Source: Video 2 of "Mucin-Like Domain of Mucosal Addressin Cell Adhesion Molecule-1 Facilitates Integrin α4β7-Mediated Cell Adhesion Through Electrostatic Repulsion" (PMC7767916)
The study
The authors use a flow chamber to study how human 293T cells stably expressing integrin α4β7 behave on its ligand MAdCAM-1, and test whether negative charge around the ligand and its mucin-like domain matter. Heparan sulfate (HS) coated on the surface mimics the charge.

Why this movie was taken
It is one of five flow chamber movies comparing surfaces and antibody pre-treatments. Here the dish is coated with purified MAdCAM-1 ectodomain (25 µg/ml) without HS, and the cells were pre-treated with murine IgG (10 µg/ml, 10 min, 37°C), the control for an α4β7 blocking antibody. Buffer has 1 mM Ca2+/Mg2+. Single grey panel; no fluorescent marker is mentioned. Assay protocol: 30 s at 0.3 and 10 s at 0.4 dyn/cm2, then from 1 to 32 dyn/cm2, doubling every 10 s; which part the movie covers is not stated. No clock, scale bar or frame interval is given. Cells moving under 1 µm/s count as firmly adherent.

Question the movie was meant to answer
Do the cells pass by, roll or stay attached on this surface under flow, and how many of each?

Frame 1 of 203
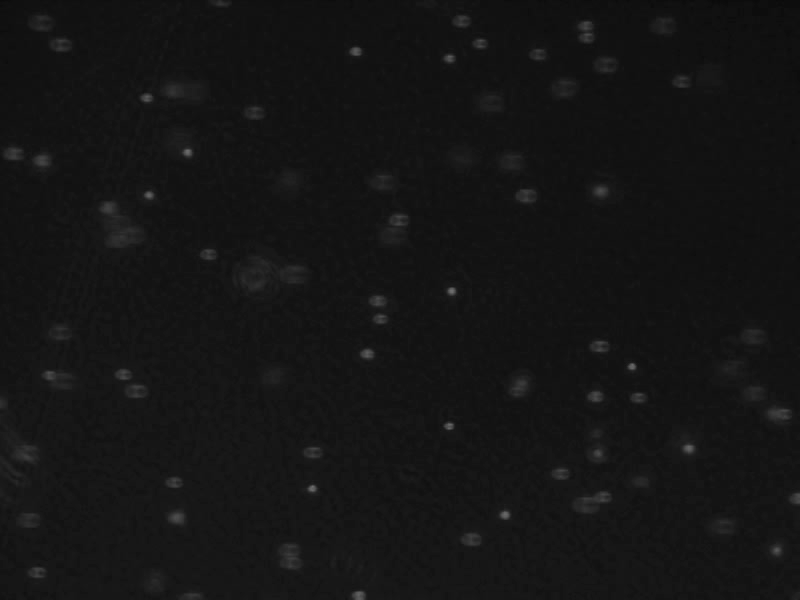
The cells are 293T cells made to display integrin α4β7, carried over a floor coated with the MAdCAM-1 ectodomain. In the body, this pair slows lymphocytes in gut venules: α4β7 binds MAdCAM-1's first immunoglobulin-like domain through a metal ion in the β7 headpiece. From other work, low-affinity, short-lived bonds let a cell roll as rear bonds break and front ones form, whereas high-affinity, extended integrin holds it still. Buffer with both Ca2+ and Mg2+ could allow either. Control IgG should leave the ligand site free, so this run asks what α4β7 does on MAdCAM-1 without the added negative charge of heparan sulfate: miss it, roll on it or hold.

The population looks mixed, with several dozen separate, mostly single cells. Many appear doubled along one axis, probably because they travel appreciably during one exposure or between interlaced fields, which would make that the flow axis. Fewer are compact and sharp, as expected of slow or arrested cells near the floor. The large, faint ones probably lie out of focus, higher in the stream and beyond the ligand's reach. One frame cannot separate rolling from free passage, or prove arrest; displacement in later frames must do that.

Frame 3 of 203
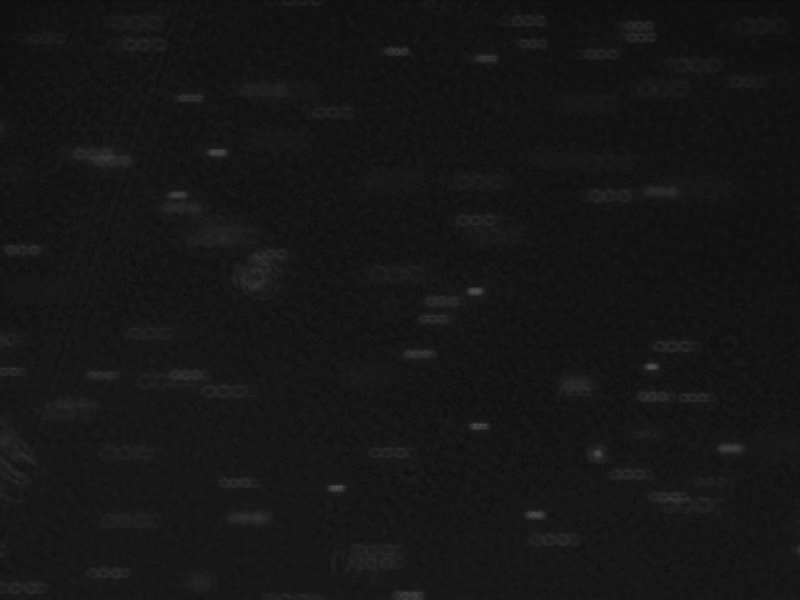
Flow now carries nearly the whole population downstream, and the integrin visibly holds almost none of it. Almost every cell shifts along a single axis, which confirms that the doubling marked the direction of flow. The compact, sharp cells advance too, so the earlier suggestion that they might be arrested is wrong for nearly all of them.

They are slower, though, moving roughly a third to a half as far as many of the ringed, out-of-focus cells. Wall shear predicts this, since fluid slows toward the floor; brief α4β7–MAdCAM-1 bonds could add drag, but one step cannot separate rolling from near-wall drift. One small cell-like body stays put while its neighbours stream past, making it a candidate for arrest on MAdCAM-1, or simply stuck debris. The large ringed object also stays, but is probably not a cell on the ligand.

The longer beaded streaks probably reflect blended exposures, so they do not show that the flow increased.

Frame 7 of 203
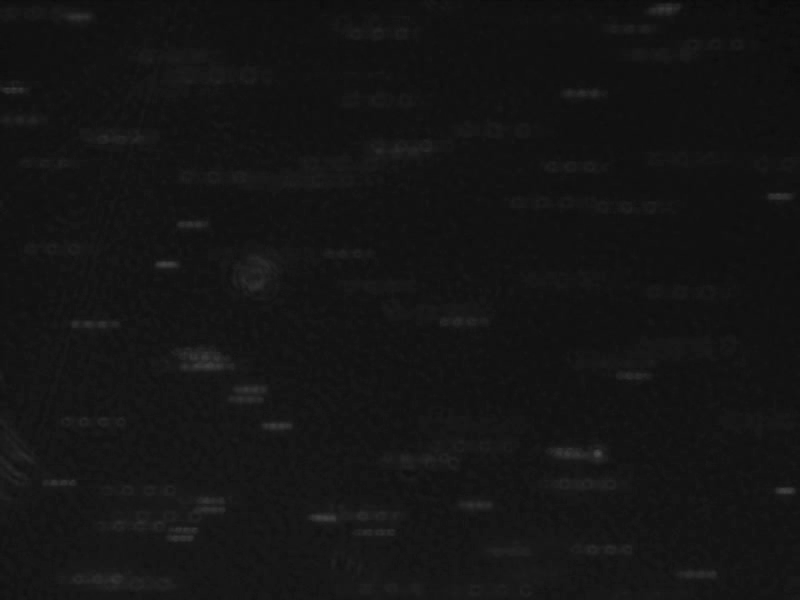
The cells keep passing over MAdCAM-1 without visible capture, and the stream now drives them faster. Several compact near-floor cells, the likeliest to touch ligand, cover steady distances each frame until frame 5, then about a quarter to a third more at frame 6 and nearly as much at frame 7. Their streaks also lengthen from frame 5 on, so speed within an exposure rises too, and uneven frame timing alone explains this less well. So early in the run, the flow is probably still building toward its first plateau; the planned rise from 0.3 to 0.4 dyn/cm2 should come only after 30 s.

Proportional speeding is what free drift predicts. In other work, bonded rolling is slower and often jerky, and it gains less speed as shear rises. These cells travel straight, many diameters per frame, without evident pauses, so bonds are probably absent or too brief to see; at this frame rate, transient contacts cannot be excluded.

The small stationary body stays put as cells stream close by, remaining a candidate for firm adhesion, though it could still be debris.

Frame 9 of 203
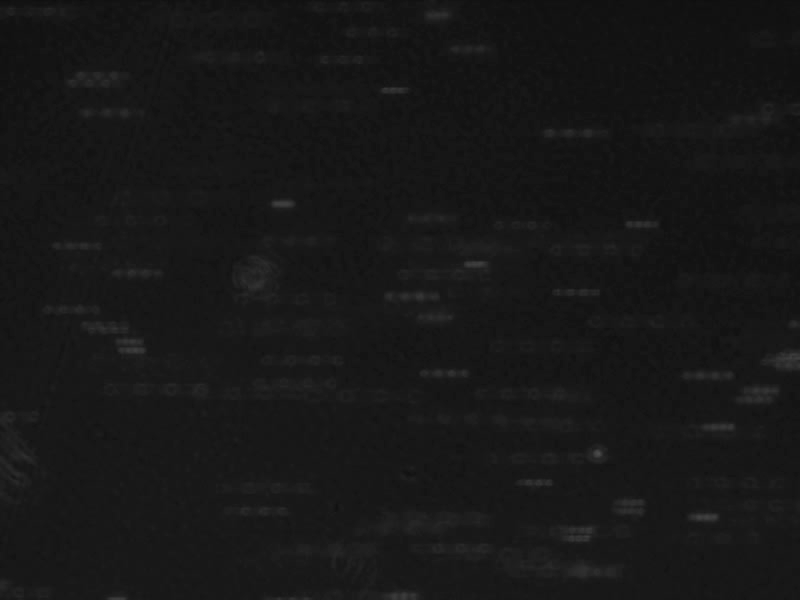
Α4β7 still does not capture any passing cell on MAdCAM-1 in this interval, and fluid drag remains the simplest explanation for how the cells move. The compact near-floor cells keep to straight paths, and the slow ones stay slow and the fast ones fast. Nearly all those I can follow cover slightly less ground (under a tenth) in the second step than in the first. A shared dip like this points to the pump or frame timing, since bonds forming and breaking would slow cells individually. The slowest cell fits drift closest to the floor, though weak bonds adding steady drag cannot be excluded.

Several cells travel as side-by-side pairs, and one small clump stays together, probably held by cell–cell contacts. The clump outpaces many near-floor singles, as expected if its bulk reaches into faster fluid.

The small stationary body remains fixed. The cell or clump touching its upstream side is gone one frame later, so it did not become a lasting anchor for that neighbour. Its own identity remains unresolved.

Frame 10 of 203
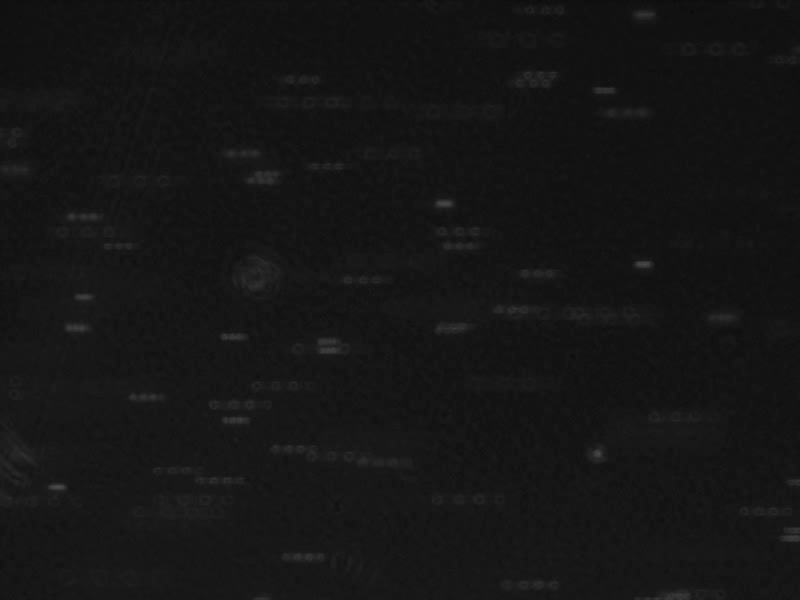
The α4β7 cells remain passengers of the stream, and this step makes stop-and-go rolling on MAdCAM-1 less likely. Each streak probably holds several closely timed exposures of one cell. In the cells I can match, streak length scales with distance covered between frames, from the slowest compact singles to cells going about three times as far. Speed within the brief exposure window therefore matches average speed over the whole interval, whereas bonds that held and released should make the two disagree. Very short contacts or a constant weak drag would still escape this test.

That threefold spread probably reflects height above the floor, where flow is slowest. The side-by-side pairs and the small clump travel intact, so shear at this level does not separate them.

All streaks shorten together, probably because fewer exposures were blended, so this is not evidence of braking. Only the small stationary body, still of uncertain identity, holds its place.

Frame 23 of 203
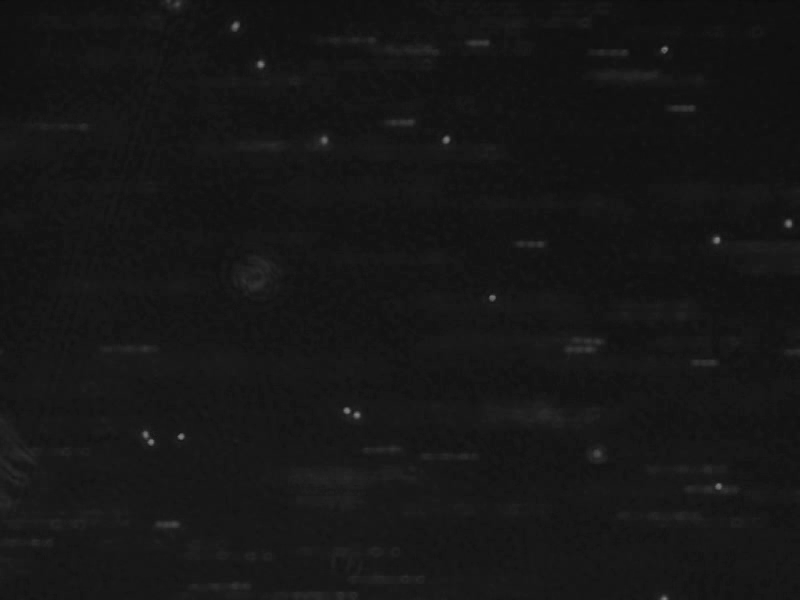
The α4β7 cells have begun to stick to MAdCAM-1, so this surface supports capture without heparan sulfate. Starting with two adjacent cells, the tethered population grows to about fifteen, appearing as sharp single points because they no longer move during an exposure. Other cells still stream past at broadly similar speed, so a stopped flow cannot explain it; capture probably depends on rare near-floor encounters, perhaps helped by settling.

The caught cells behave in two ways. The first pair and a lone mid-field cell keep their positions across several frames, suggesting firm adhesion by long-lived bonds. Others creep downstream by a fraction of a diameter to about one diameter between views, as expected if bonds at the rear break while new ones form in front. That fits slow rolling, though without scale or timing the 1 µm/s cut-off cannot be applied.

The original stationary body keeps a halo the captured cells lack, so it is less convincing as an adherent cell than I suggested.

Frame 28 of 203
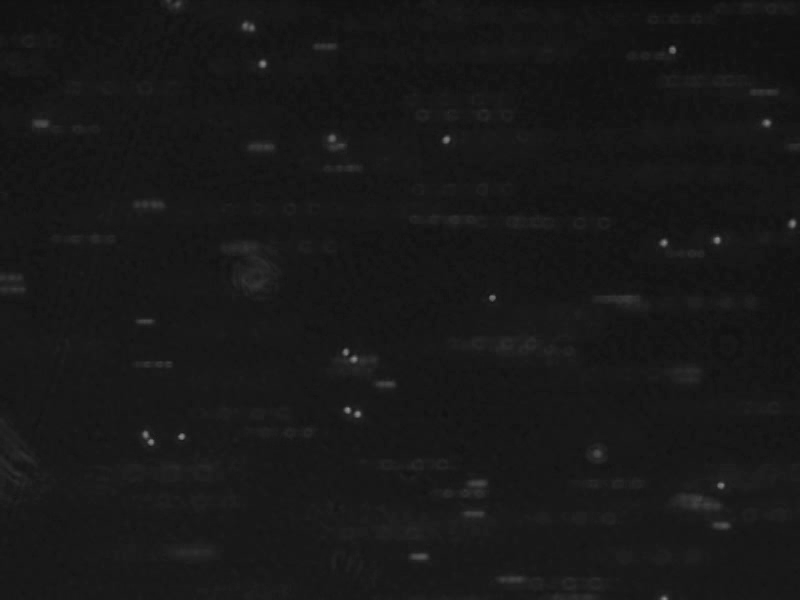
MAdCAM-1 captures four more cells over these five frames, and this time the transition from drift to adhesion can be followed. Two singles and one side-by-side pair stream with the near-floor cells, cover many diameters per frame, then stop within about one frame interval. Afterward they shift little or not at all, so the first tethers were probably reinforced quickly by further α4β7 bonds, although a brief rolling phase could fall between frames.

All the cells already caught also remain, so capture outpaces release and the tethered group rises to about nineteen. Around half barely move. A few creep downstream by roughly one diameter over the whole interval, tens of times slower than drifting neighbours, as expected for bond-limited rolling. One creeping body looks two-lobed and seems to have turned, perhaps a rolling doublet.

Many cells still pass uncaught. Dependence on α4β7 itself needs the blocking-antibody comparison.

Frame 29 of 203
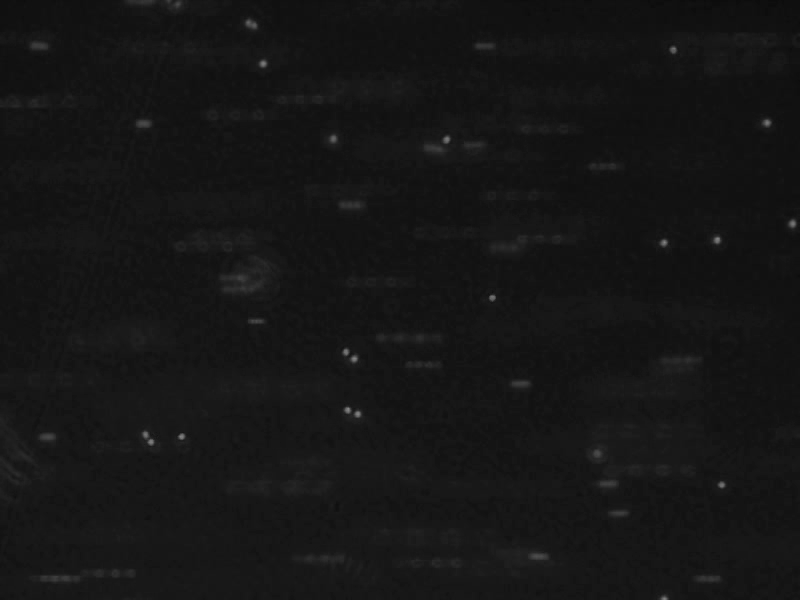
The α4β7 bonds on MAdCAM-1 keep every caught cell in place through this step, while no passing cell is newly captured. All nineteen or so tethered bodies remain, and most do not measurably shift. The two-lobed one, probably a doublet, creeps on by under half a diameter, which fits slow rolling in which bonds at the rear let go as new ones form in front.

Even the slowest near-floor drifters cover roughly a dozen cell diameters, and I see no cell at an intermediate speed. This gap suggests that a productive contact slows a cell steeply, probably as several bonds form quickly, rather than adding mild drag.

One near-floor cell that lay almost alongside a caught cell is carried far downstream, and another now passes just beside a second caught cell still in motion. Being close to an adherent neighbour is therefore not enough for capture. Probably a cell must touch MAdCAM-1 itself, with enough active integrin facing the floor. One step is too short to estimate a capture rate.

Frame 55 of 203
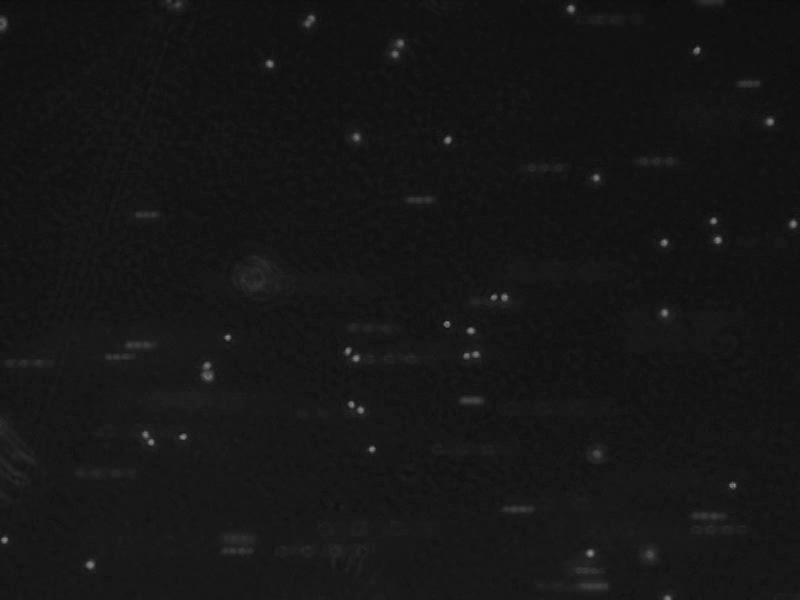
MAdCAM-1 now holds about twice as many α4β7 cells, close to forty counting clump members. Singles, pairs and small clumps keep arriving, while all of the roughly nineteen caught earlier remain in view. Bond formation therefore still outpaces permanent release.

The older cells separate more clearly by behaviour. Over half stay within about one diameter, consistent with firm adhesion. A few roll two to three diameters, and the doublet about seven, its two lobes changing orientation as it goes, as expected if rear bonds fail while rotation brings fresh integrin to the ligand.

Capture is not always final: one pair sits sharp beside an older pair, then leaves. A matching pair later holds still about a dozen diameters downstream, so it was probably released and recaught.

A newly captured cell also has a halo and creeps before slowing, so my use of the halo against the original stationary body was too strong. Fewer cells now stream past, perhaps from reduced supply or capture upstream.

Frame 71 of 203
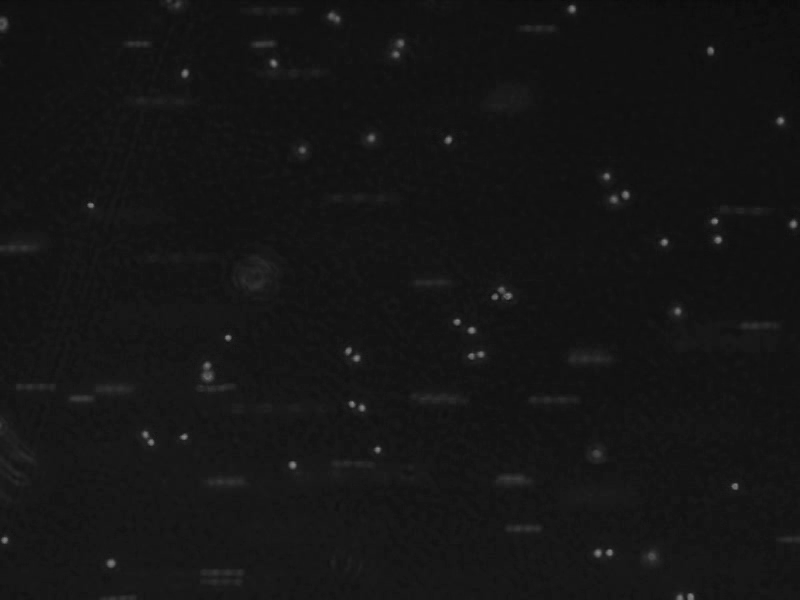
The α4β7 cells keep accumulating on MAdCAM-1, and some adherent cells now seem to help catch others. About nine more cells attach while all those held earlier remain, bringing the total close to fifty. Four settle as isolated singles. The other five stop at or beside occupied sites: three singles against held cells, two of them just downstream, and one pair beside a creeping single. Probably a collision slows a passing cell long enough for its own integrin to bind, though cell–cell adhesion could also hold it. So proximity, insufficient at frame 29, may raise the odds.

Rolling also gives way to arrest in some cells. One older roller covers over two diameters but nearly stops by the end, and a newly caught single creeps briefly, then holds, as expected if bonds accumulate faster than they break. The rolling doublet instead advances unevenly as it turns, probably pivoting from one lobe's bonds to the other's.

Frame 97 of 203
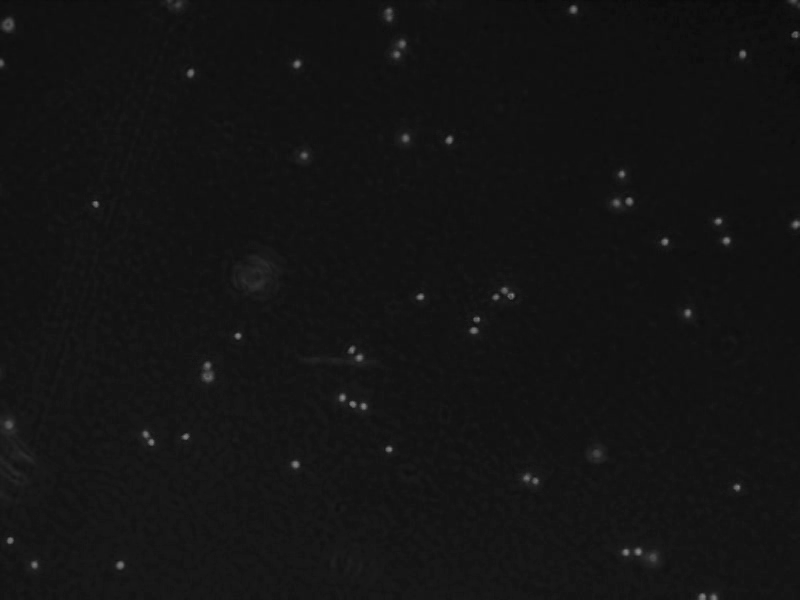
The α4β7–MAdCAM-1 bonds meet a stronger pull, give briefly, then hold nearly every cell again. At frame 83 about eleven of the fifty or so held cells jump forward together, and passing cells smear into clearly longer streaks, which supports a rise in shear, although no readout confirms it. By frame 89 the group is as still as before, probably because slipping cells form new bonds as they roll. In lymphoid cells, moderate force even lengthens the life of this bond before higher force shortens it [PMC10670920].

Three side-by-side pairs lurch downstream by one to two diameters or more between frames 83 and 88. Two hold again, one of them after reaching a held cell. The third slides about one and a half diameters in two frames and is gone at frame 85, a clear detachment of cells held since about frame 48. Pairs catch more drag, so probably some bonds fail and others re-form only if contact is kept.

Many singles still barely move, as expected for firm adhesion. Others roll several diameters: one speeds up, one slows and the doublet keeps turning, so bond strength probably varies between cells. One roller leaves over the downstream edge.

New captures within the field come mostly before frame 84, and rollers also enter from upstream. The total peaks in the middle to high fifties, then levels off in the low fifties as passing cells dwindle, probably through reduced supply and shorter contact times.

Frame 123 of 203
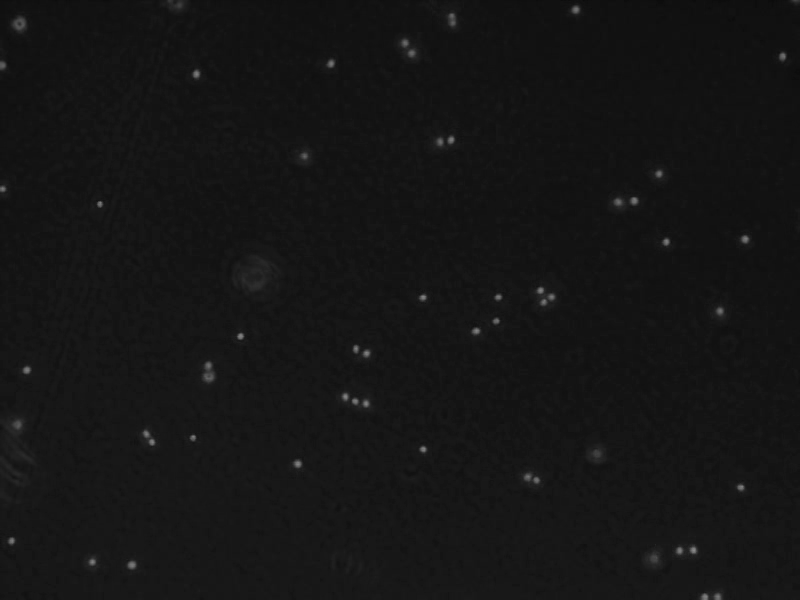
The stream is pulling harder on the α4β7–MAdCAM-1 bonds, and the held cells increasingly give ground by rolling rather than letting go. At frame 103 about a fifth of them jump forward within a single frame; over the next few frames several go on creeping or speed up, a clump breaks from one anchored member, and a side-by-side pair lurches. Such simultaneous changes, twenty frames after the similar burst at frame 83, suggest a shear step, although no readout confirms it. The pair stops beside a held cell, then jumps clear by frame 123, so that neighbour only delayed it.

Many cells still shift less than a diameter, whereas others roll three to eight. The freed clump turns as three cells hold together, so its cell–cell contacts outlast its grip on the floor. One pair splits instead, as one member rolls on and the other stays, probably because their bond numbers or affinities differ.

One single accelerates over about eight diameters and leaves downstream; I see no clear detachment into the stream in this interval. Rollers entering upstream partly replace those leaving, so the total stays just over fifty.

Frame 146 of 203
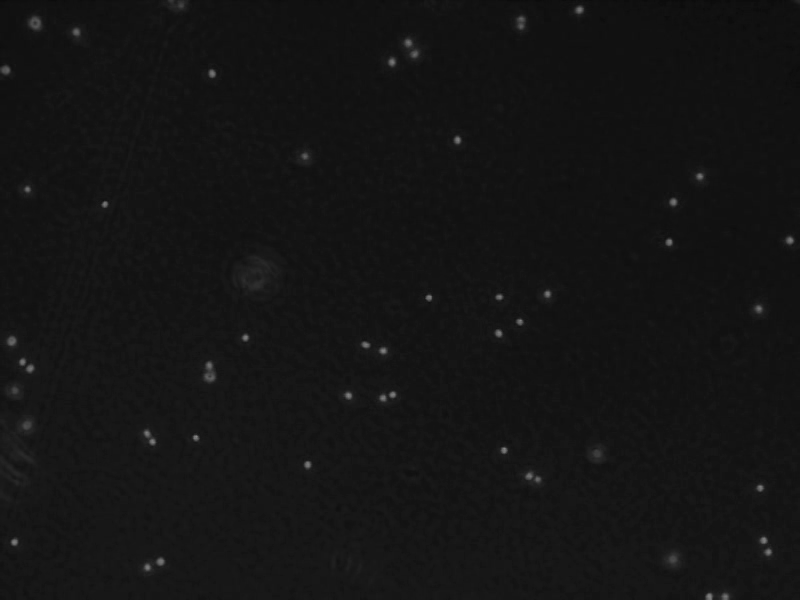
Stronger flow now breaks more cells loose from MAdCAM-1, yet α4β7 keeps most cells on the surface by letting them roll. By frame 126 a compact trio has lost two members and a pair one; by frame 131 another pair loses its upstream member. As with the pair lost at frame 85, only grouped cells vanish within the field, so some probably held mainly to neighbours, or caught extra drag.

Several singles and pairs roll six to nine diameters, suggesting that bonds still re-form as fast as they break. Others move less than one diameter. By frame 146 another trio splits, as two cells roll away from an anchored third.

Sudden shared jumps at frames 83, 103, 123 and 143 fit shear doubling every 20 frames. If each step lasts the planned 10 s, frames are about half a second apart and shear is now probably 8 dyn/cm². At frame 143 about half the cells jump at once, the largest burst so far. Earlier bursts were strongest in the first frames and then eased, even among cells that stayed bound, so bonds probably re-form or multiply under steady load. Upstream rollers replace losses, keeping about fifty cells in view.

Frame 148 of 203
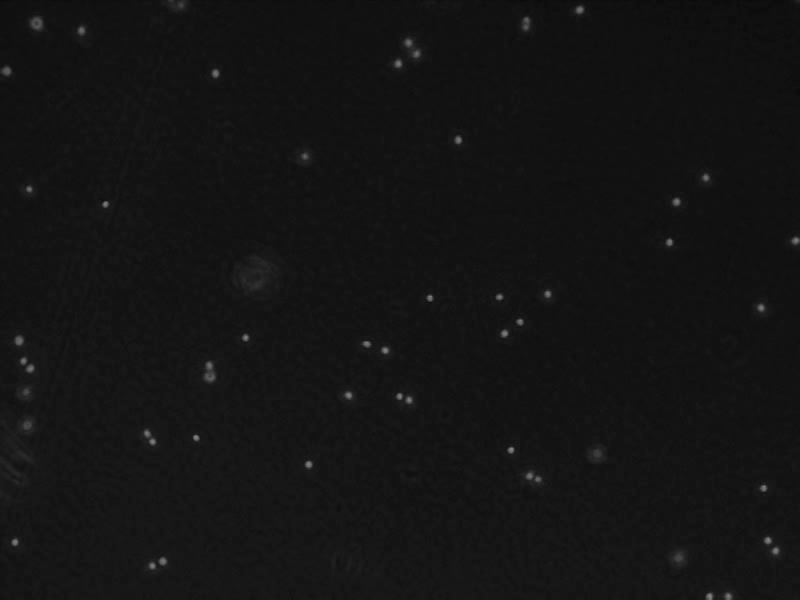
The α4β7–MAdCAM-1 bonds hold every cell in view through these two frames, with no detachment or new capture that I can see. About half the cells barely shift. Most clear rollers advance a little under one diameter, somewhat faster than before the burst at frame 143, and about half the cells now roll where under a third did. The rupture and renewal of bonds therefore run faster but are probably still balanced.

The pair that left its anchored neighbour now shows how rolling can become jerky. In the second step its fuzzier, upstream cell swings past its partner by about two and a half diameters, while the partner moves about half of one. The upstream cell's bonds probably failed, leaving the partner as a tethered pivot until the swinging cell could rebind downstream. Their contact apparently survived, although matching the two cells relies on their different halos.

In the uppermost trio, one member catches up while the other two hardly move, so adjacent cells under similar flow grip differently, probably through different bond numbers or affinities.

